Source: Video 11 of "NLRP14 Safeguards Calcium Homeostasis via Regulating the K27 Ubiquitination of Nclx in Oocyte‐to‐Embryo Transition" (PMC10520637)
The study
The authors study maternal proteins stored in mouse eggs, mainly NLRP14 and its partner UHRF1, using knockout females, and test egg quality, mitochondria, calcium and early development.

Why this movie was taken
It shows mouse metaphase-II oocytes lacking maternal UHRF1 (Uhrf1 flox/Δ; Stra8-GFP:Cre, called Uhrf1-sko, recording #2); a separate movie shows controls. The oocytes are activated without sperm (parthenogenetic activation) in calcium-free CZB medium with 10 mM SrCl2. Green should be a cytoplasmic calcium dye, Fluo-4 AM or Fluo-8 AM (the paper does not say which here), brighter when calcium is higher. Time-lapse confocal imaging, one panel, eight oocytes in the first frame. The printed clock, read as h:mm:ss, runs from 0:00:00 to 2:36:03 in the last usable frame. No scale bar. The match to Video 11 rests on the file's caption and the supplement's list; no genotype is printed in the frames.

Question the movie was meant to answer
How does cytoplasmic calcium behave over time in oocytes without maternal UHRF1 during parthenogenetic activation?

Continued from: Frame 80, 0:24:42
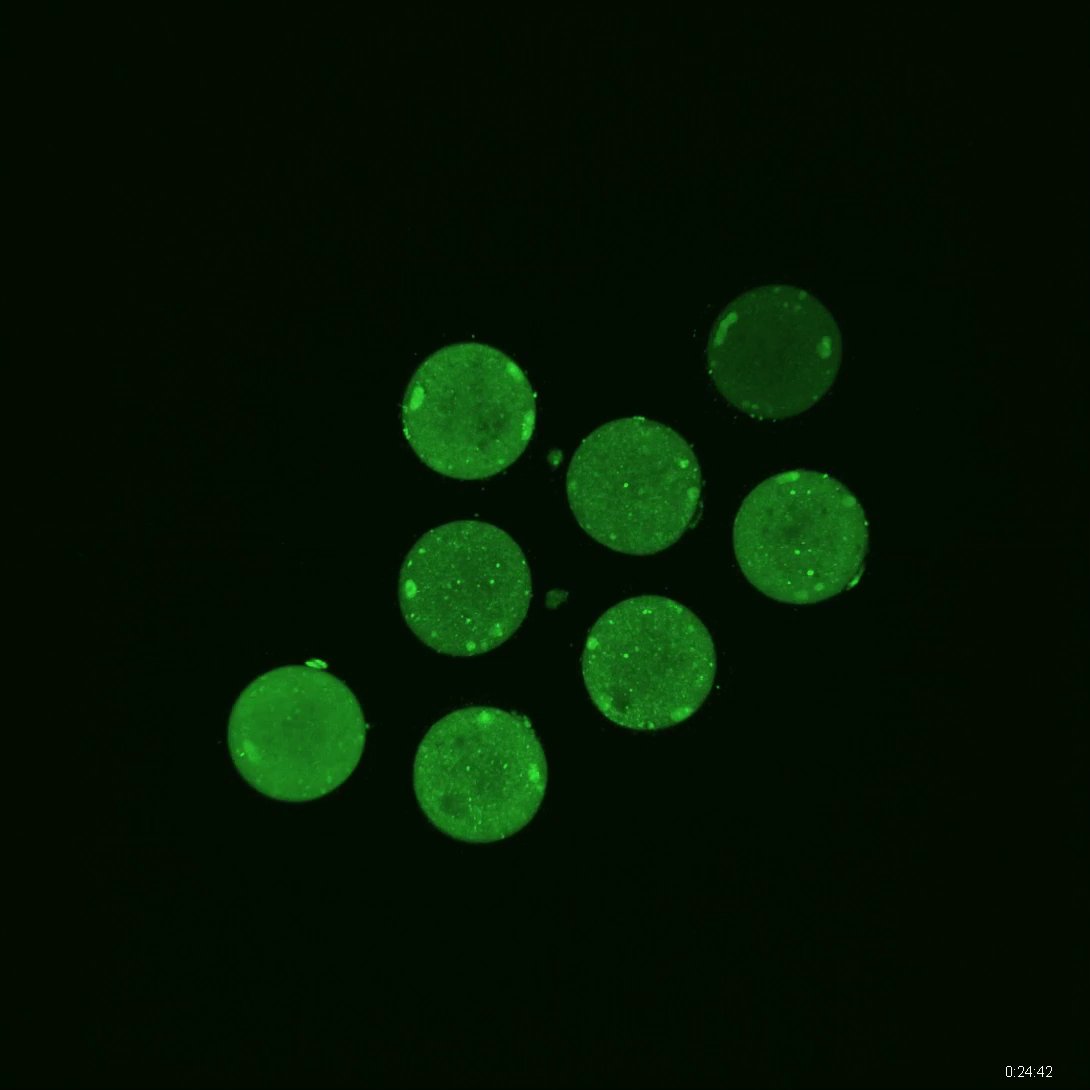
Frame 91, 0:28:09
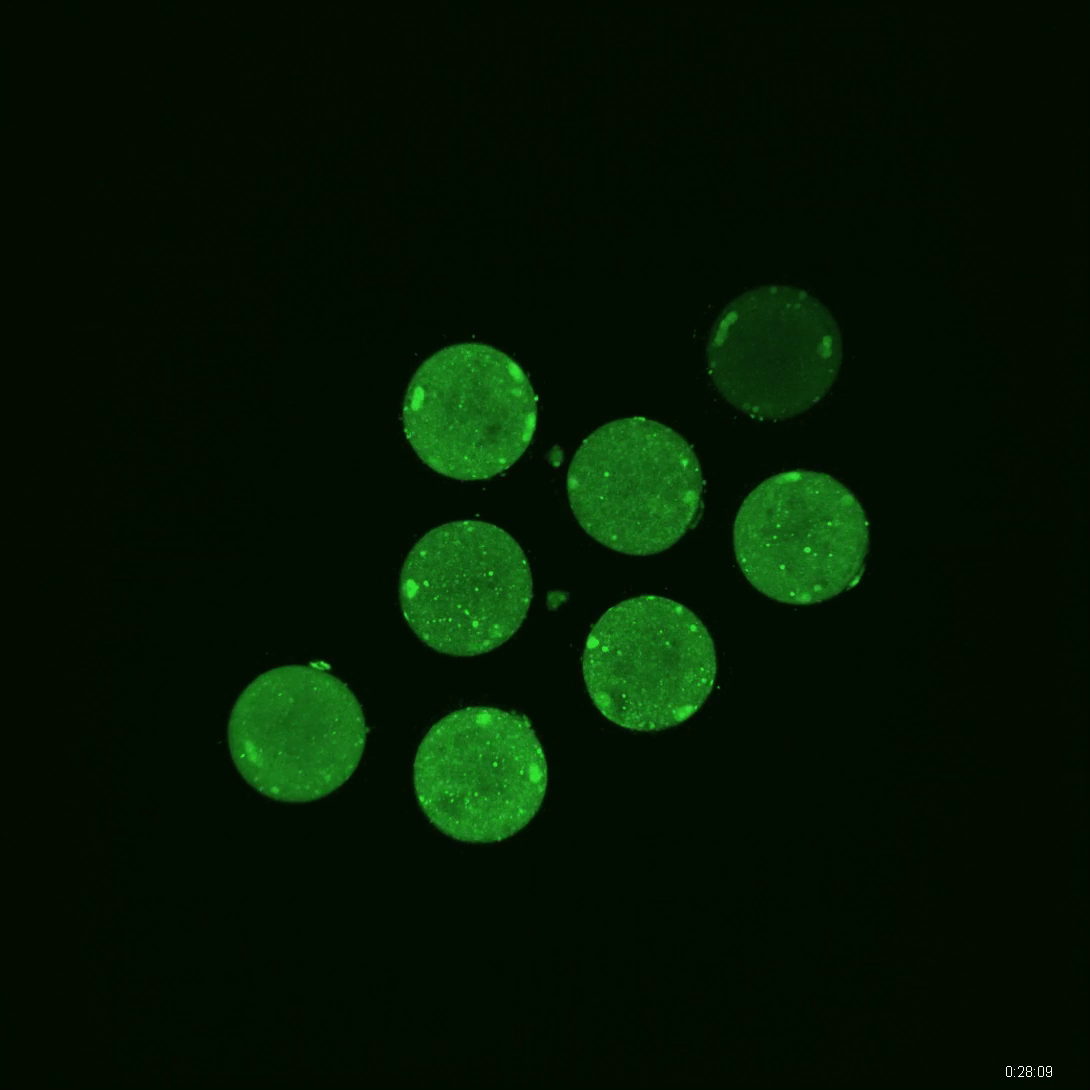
The outlying egg that fired twice is now in the slow recovery phase of its second pulse: its cytoplasm dims steadily over three and a half minutes but stays well above the rest level it reached between pulses. Release through IP3 receptors is probably waning while SERCA and plasma membrane pumps gain only slightly on the remaining leak and strontium entry, as in its first plateau. Small puncta begin to show in this egg as well. Organelles may be taking up calcium or strontium after repeated release, although fading cytoplasm would also unmask dye already there.

The opposite outlying egg completes its decline and stays faint and almost free of internal puncta, so its pumps can hold the signal low despite continued strontium; it has not yet fired again.

The six clustered eggs fire no new pulse but keep creeping upward, by roughly 5 to 10%, with the bottom egg brightest. Their puncta persist and look somewhat coarser. The climb could reflect continuing release that outpaces clearance, or growing strontium and dye loading, and without controls it cannot be assigned to UHRF1 loss.

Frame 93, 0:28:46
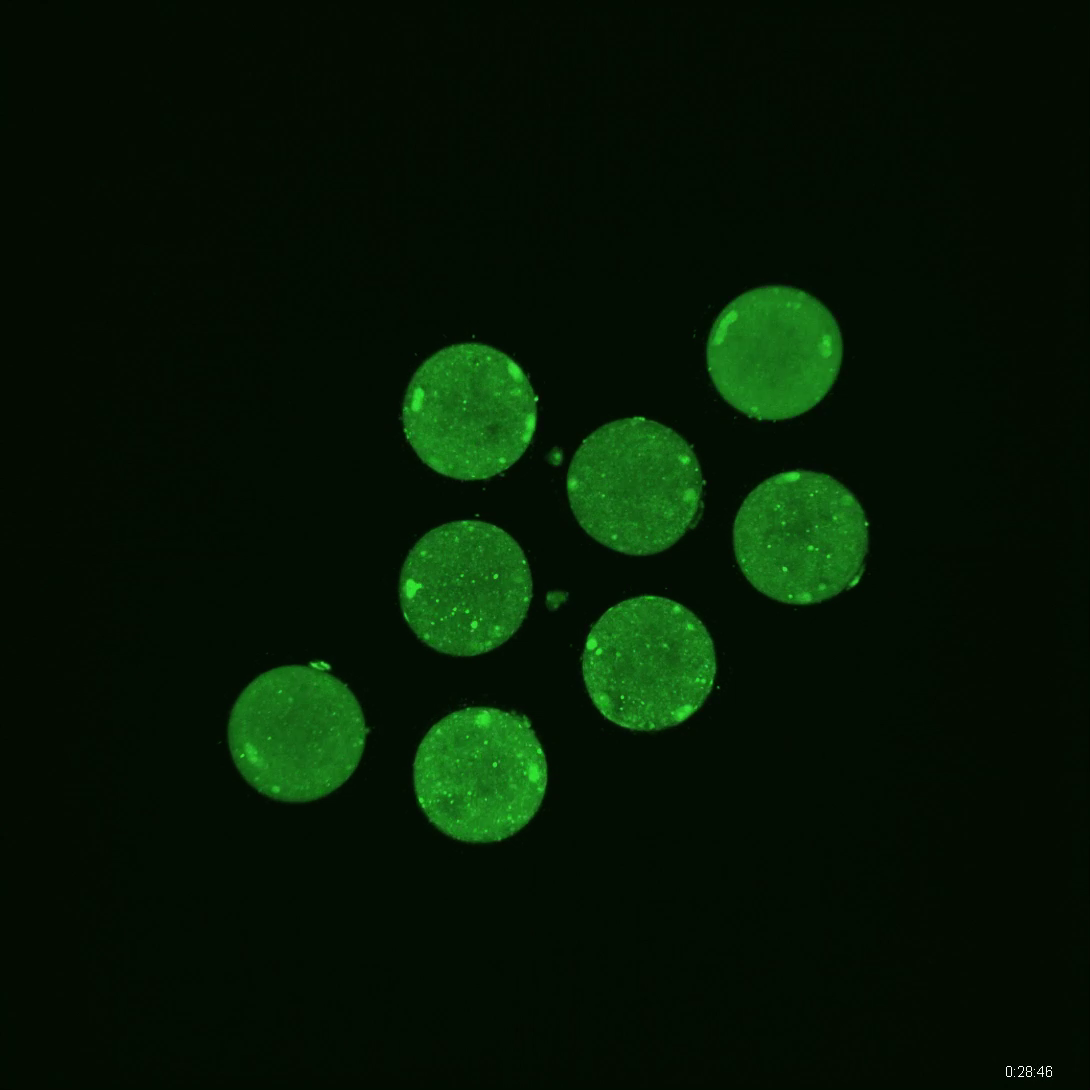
The opposite outlying egg now fires its second pulse, so two of the eight eggs lacking UHRF1 have ended release and restarted it. Within 37 seconds its cytoplasm goes from the faintest of all to among the brightest, evenly from cortex to centre, which fits regenerative opening of IP3 receptors. It had been low for roughly four minutes, close to the other outlying egg's three. That similarity hints at a shared recovery time, probably SERCA refilling the endoplasmic reticulum with recaptured calcium and strontium while the receptors recover from inhibition.

This egg's cortical patches barely change as the cytoplasm around them rises, strengthening the trapped-dye reading.

The other outlying egg keeps dimming slowly, and the six clustered eggs stay elevated without a new pulse. So far only the eggs that cleared their signal have refired, suggesting, though not proving, that incomplete clearance or sustained store leak blocks the next pulse.

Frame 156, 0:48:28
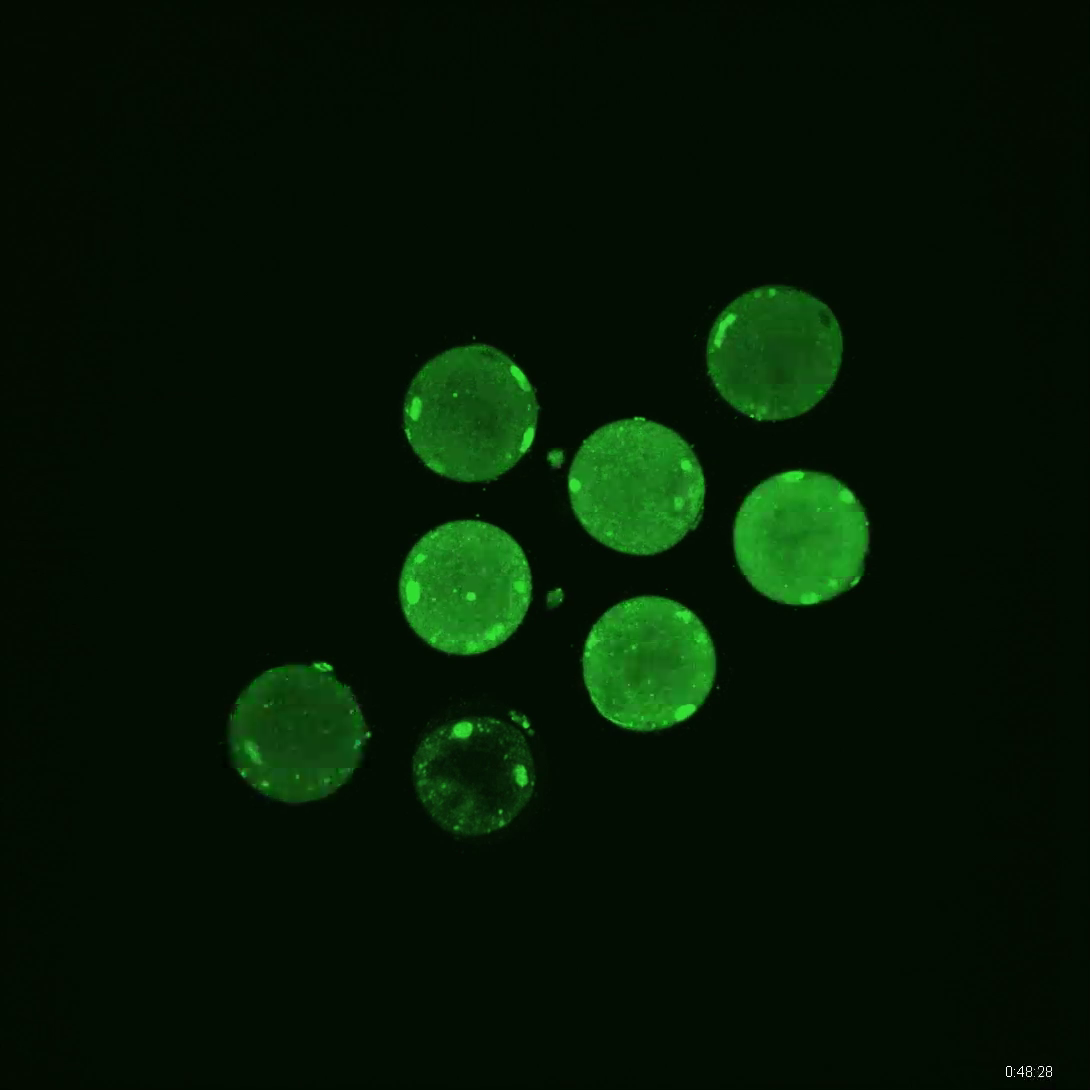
Oscillation now spreads into the cluster, while one egg there lyses. The first egg to refire is faint at 35:20, bright at 38:47, faint at 41:54 and bright again at 45:02, so its plateaus have shortened to about four minutes and its stores keep recharging without external calcium. Two clustered eggs also drop and then brighten throughout, one of them twice, and a third ends its half-hour plateau near 46:30 and is close to rest by 48:28. Their long elevation was therefore reversible, which argues against permanently strontium-bound dye, and each clears before refiring, consistent with receptors needing to recover. The opposite outlying egg holds its second plateau for over 18 minutes, to about 47 minutes.

The puncta-rich bottom egg climbs fastest and turns granular. At 36:54 it abruptly swells by about 5% in radius while a faint cloud of dye appears around it, and within two minutes its cytoplasm is nearly empty. It then shrinks to about 90% of its original radius and never refires. Swelling and dye spilling outside show membrane rupture, not pumping. In strontium, sustained calcium elevation ending in lysis also occurs in normal mouse eggs (PMC7846092), so this death cannot be assigned to UHRF1 loss.

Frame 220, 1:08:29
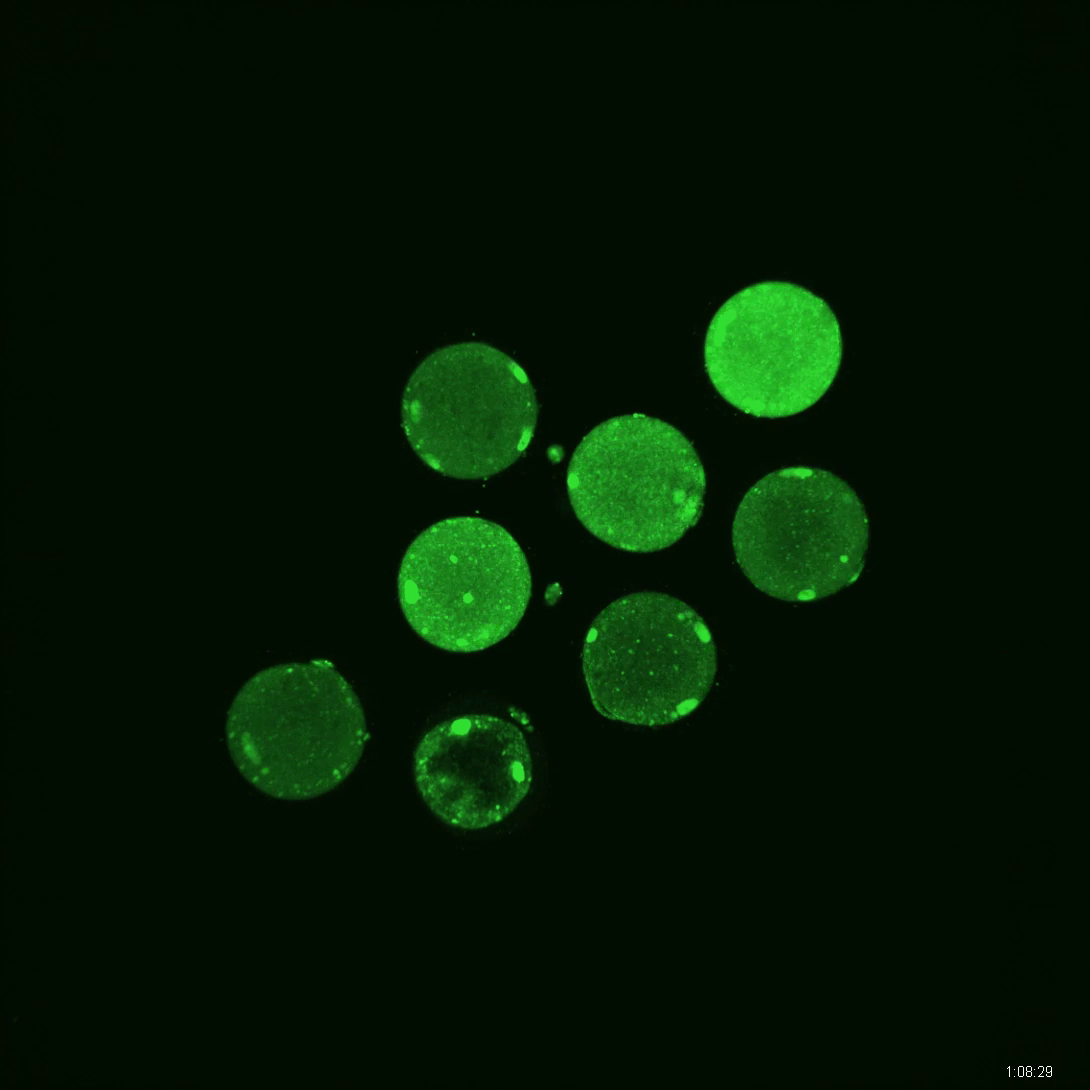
Five of the seven surviving eggs now run repeated, brief calcium pulses, so most of these UHRF1-deficient eggs can both end and restart release. The two outlying eggs and three clustered eggs each brighten throughout every eight to eleven minutes and clear again in about two to five, much faster than their first plateaus. SERCA and plasma membrane pumps now probably bring release under control sooner, and the endoplasmic reticulum recharges with recaptured calcium and strontium. The pulses keep no fixed order between eggs, which argues for independent pacemakers. Nearly every egg's peak is brighter than its last, possibly from fuller stores, strontium loading or accumulating dye.

The central egg and one clustered neighbour stay elevated and do not refire, while the neighbour's puncta coarsen. This strengthens the link between clearing and refiring, and leak or poor pumping could hold them there.

One oscillating egg shows a small bulge at its cortex from about an hour, perhaps the start of second polar body extrusion, which follows strontium oscillations in normal eggs (PMC7846092); without a chromatin marker that is a guess. The emptied egg never pulses, but its remnant slowly brightens, probably as dye binds ions in leftover membranes.

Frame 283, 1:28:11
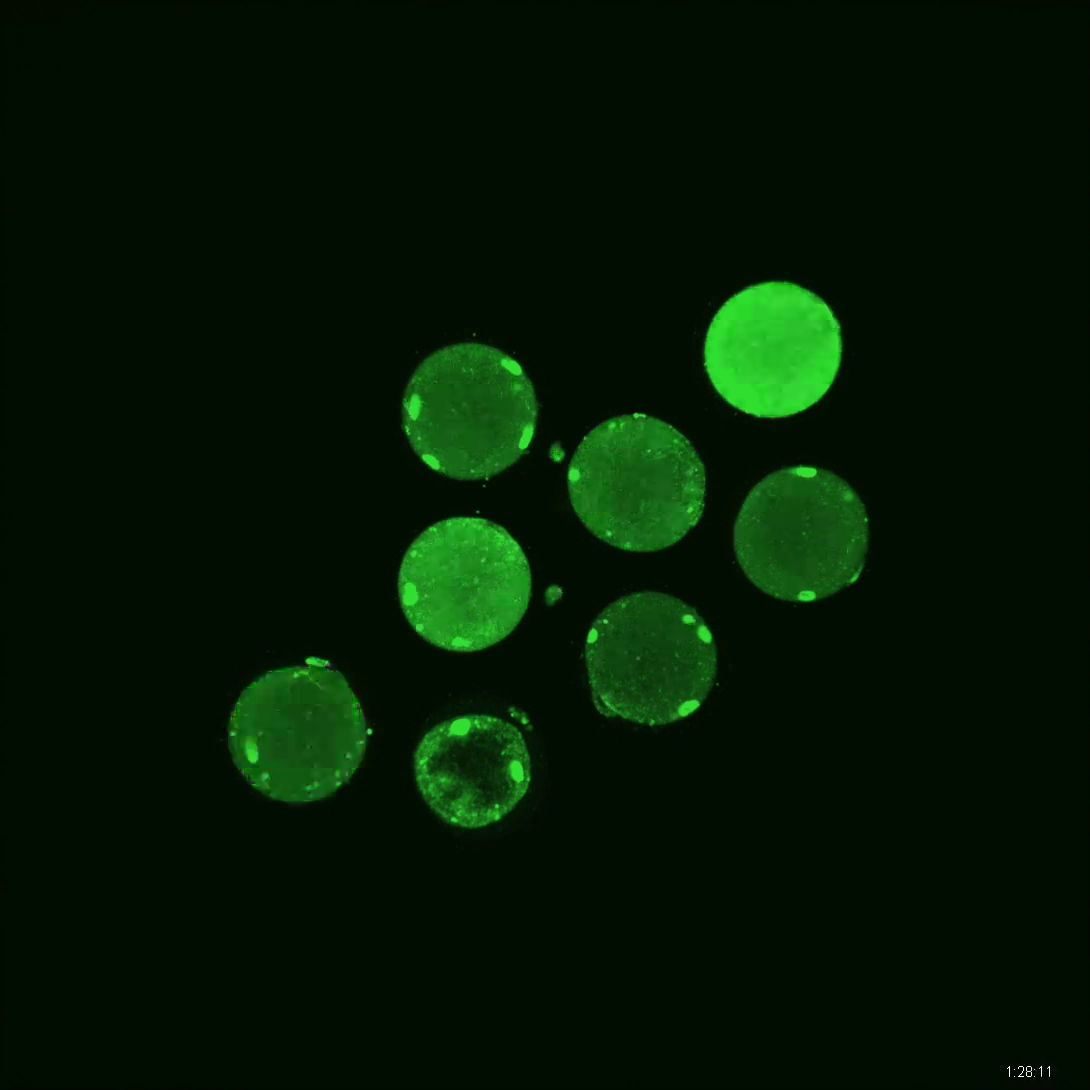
Six of the seven survivors now oscillate, because the central egg ends its hour-long plateau at about 1:10:30 and begins pulsing. It fires at about 1:12:30, 1:18:30 and 1:23:50, each time moderately bright and cleared in about three minutes. Its long elevation was therefore no permanent block. These small pulses from a raised baseline, only five to six minutes apart, fit a store that fires before it is fully recharged.

The outlying egg that is bright now has settled into a fairly steady rhythm, with pulses starting at about 1:06:40, 1:16 and 1:26, so its stores recharge in about ten minutes. The opposite outlying egg fires strongly at about 1:11:40 and again at 1:25:20, a longer gap than before. Two clustered eggs fire within a minute of the rhythmic egg at about 1:16 but stay faint at its next pulse, so that overlap looks like chance rather than coupling. A third clustered egg fires strongly at about 1:08:30 and 1:22. Only the central egg's neighbour stays elevated without refiring.

The cortical bulge persists and is now set off by a cleft, modestly strengthening the polar body guess. Meiotic exit would fit this timing, but chromatin is unseen.

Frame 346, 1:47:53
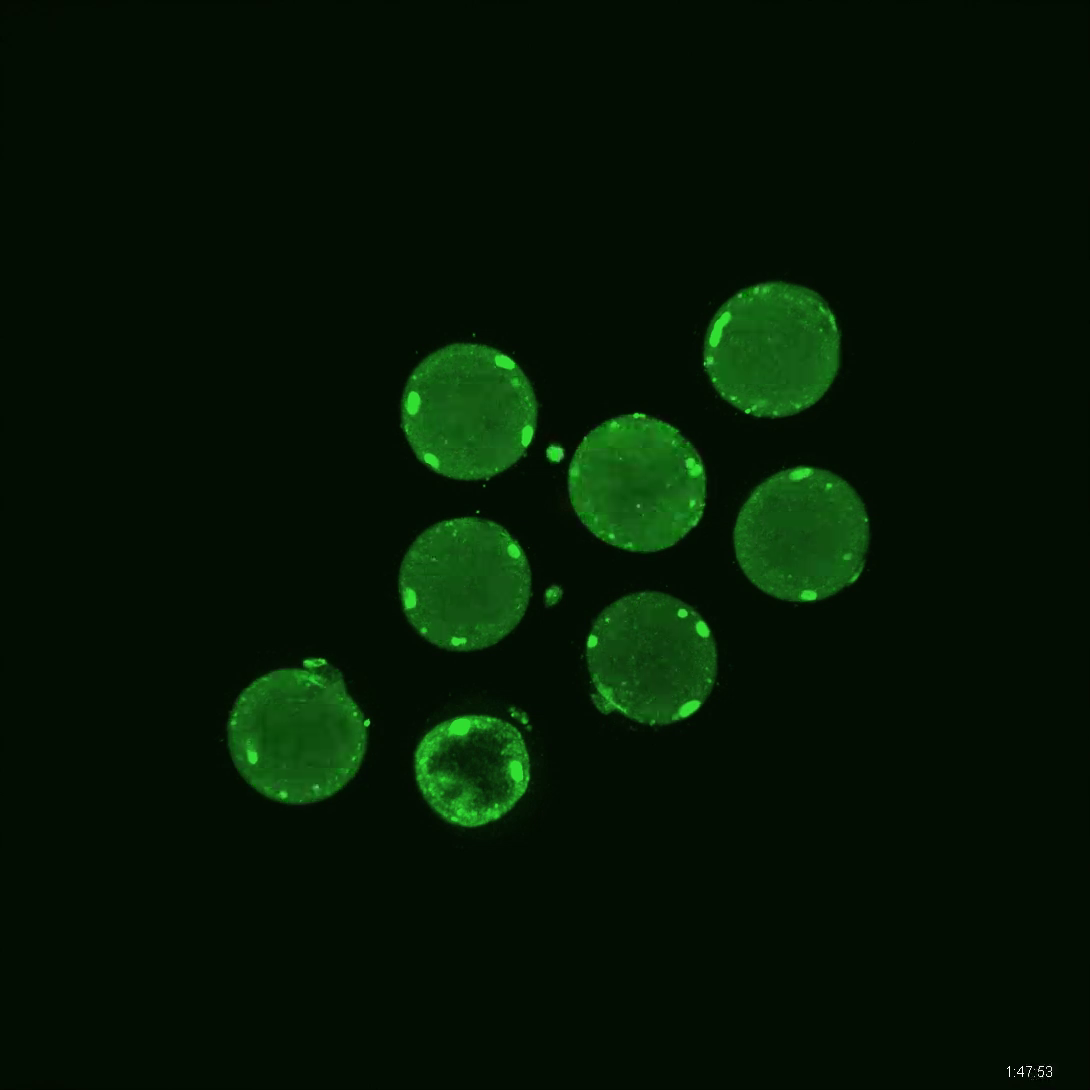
All seven surviving eggs now end and restart their calcium release, so losing maternal UHRF1 does not abolish repeated pulsing. The neighbour that had stayed elevated for 80 minutes drops at 1:34, fires throughout its cytoplasm at about 1:40 and clears again within about three and a half minutes, so its plateau was reversible, not a permanent failure to refire. The central egg keeps a regular rhythm of moderate pulses, starting near 1:29:45, 1:36:20 and 1:43:10; its frequent, smaller pulses may mean partial store refilling.

Pulses clear within about three minutes, far faster than the first plateaus, so pumps probably overtake release sooner. The rhythmic outlying egg fires again at about 1:37, eleven minutes after its last pulse. It is still saturated when the upper clustered egg also saturates at 1:38:49, but the two had not fired together at the earlier peaks, so the overlap is probably chance. The opposite outlying egg fires at about 1:43, after a longer wait of over seventeen minutes. At 1:47:53 all survivors are low, probably by chance.

The opposite outlying egg now bulges at its cortex too. Both bulges brighten with their egg's pulse, which fits cytoplasm-filled outgrowths, perhaps second polar bodies, although fragmentation remains possible.

